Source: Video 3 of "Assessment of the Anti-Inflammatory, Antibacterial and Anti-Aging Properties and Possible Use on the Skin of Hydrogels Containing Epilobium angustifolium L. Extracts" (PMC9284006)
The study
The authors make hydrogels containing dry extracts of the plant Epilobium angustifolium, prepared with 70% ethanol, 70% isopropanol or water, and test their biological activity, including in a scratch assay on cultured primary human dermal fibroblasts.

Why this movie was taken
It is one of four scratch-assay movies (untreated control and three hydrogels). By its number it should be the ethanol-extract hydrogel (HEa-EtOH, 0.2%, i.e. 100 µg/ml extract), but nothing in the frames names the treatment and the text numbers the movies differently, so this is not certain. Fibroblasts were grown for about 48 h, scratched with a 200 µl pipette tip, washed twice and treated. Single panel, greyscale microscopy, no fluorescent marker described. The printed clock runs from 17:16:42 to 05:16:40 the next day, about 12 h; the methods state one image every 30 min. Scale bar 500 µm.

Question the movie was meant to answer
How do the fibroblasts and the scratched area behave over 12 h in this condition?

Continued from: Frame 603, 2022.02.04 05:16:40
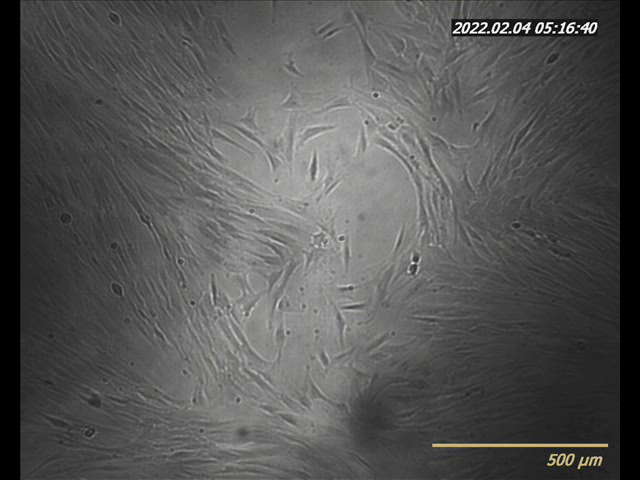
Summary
Dermal fibroblasts repopulate a scratch by reattaching at the cut, polarising toward free space, and moving as loosely connected cells. From 17:16 to 18:46, many compact clumps on the margins flattened into spread cells, while the 450–550 µm gap barely narrowed. By 19:16, individuals on both sides were extending, and by 21:16 a left-edge cell had detached and was migrating alone. Leaders faced each other across about 190–330 µm at 23:16. By 02:46, thin lines of cells nearly spanned the gap in its upper part and near its lower end. The upper leader shrank on reaching left-side cells and probably turned along the gap, so that line had separated into spindles by 04:16. Behind and at the edge, about ten fibroblasts rounded or thickened, became pairs and respread, consistent with mitosis, although chromosomes were unseen. At 05:16, the wound held a dense mid-left tongue, scattered single cells and a bare pocket beside a right-margin bundle lying along the cut. Protrusion, rear release and re-aiming are visible; actin, myosin and integrin roles are inferred from fibroblasts generally.

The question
The movie answers the descriptive question clearly: fibroblasts recover at the margins, enter from both sides and partly repopulate the scratch, but do not close it in 12 h. The frames at 17:16 and 18:46 show recovery with little advance, 23:16 shows narrowing, 02:46 shows near-bridging, and 05:16 shows incomplete closure. It answers closure rate only partly, because scattered leaders shorten tip-to-tip distance while bare substrate remains, and dimming and shadows hide some edges. It cannot show whether the treatment speeds or slows repair: the hydrogel's identity is uncertain, and the three companion movies, filmed on other dates and naming no treatment in the frames viewed, also end only partly repopulated. Migration probably dominates, with division contributing a little.

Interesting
1. The right-margin bundle hardly advanced sideways, and its flank drew back by about 40 µm late on as an outer cell slid along it, whereas cells near both its ends entered the gap and the left stream formed a tongue. Alignment at wounding may set local closure speed; moderately sure of the association, not the cause. Test by scratching fibroblasts aligned on grooves at different angles, matching density.

2. Many margin clumps respread within 90 min, so early outcome may reflect reattachment as well as migration. Fairly sure of respreading; its effect on closure is unknown. Test with viability dyes and tracking, comparing scratches with barrier-removal gaps, which injure cells less.

3. Isolated migrants repeatedly shortened, changed shape and moved along the gap, one probably after meeting cells from the other side, as contact inhibition of locomotion would predict (PMC4761371). Fairly sure of the behaviour; the explanation is a guess, since lack of neighbours, extract or culture conditions could also affect persistence. Test by tracking nuclei in single and stream-associated cells, treated and untreated, and by disrupting N-cadherin, scoring direction as well as closure because its knockdown speeds scratch migration in 3T3 fibroblasts (PMC3352877).

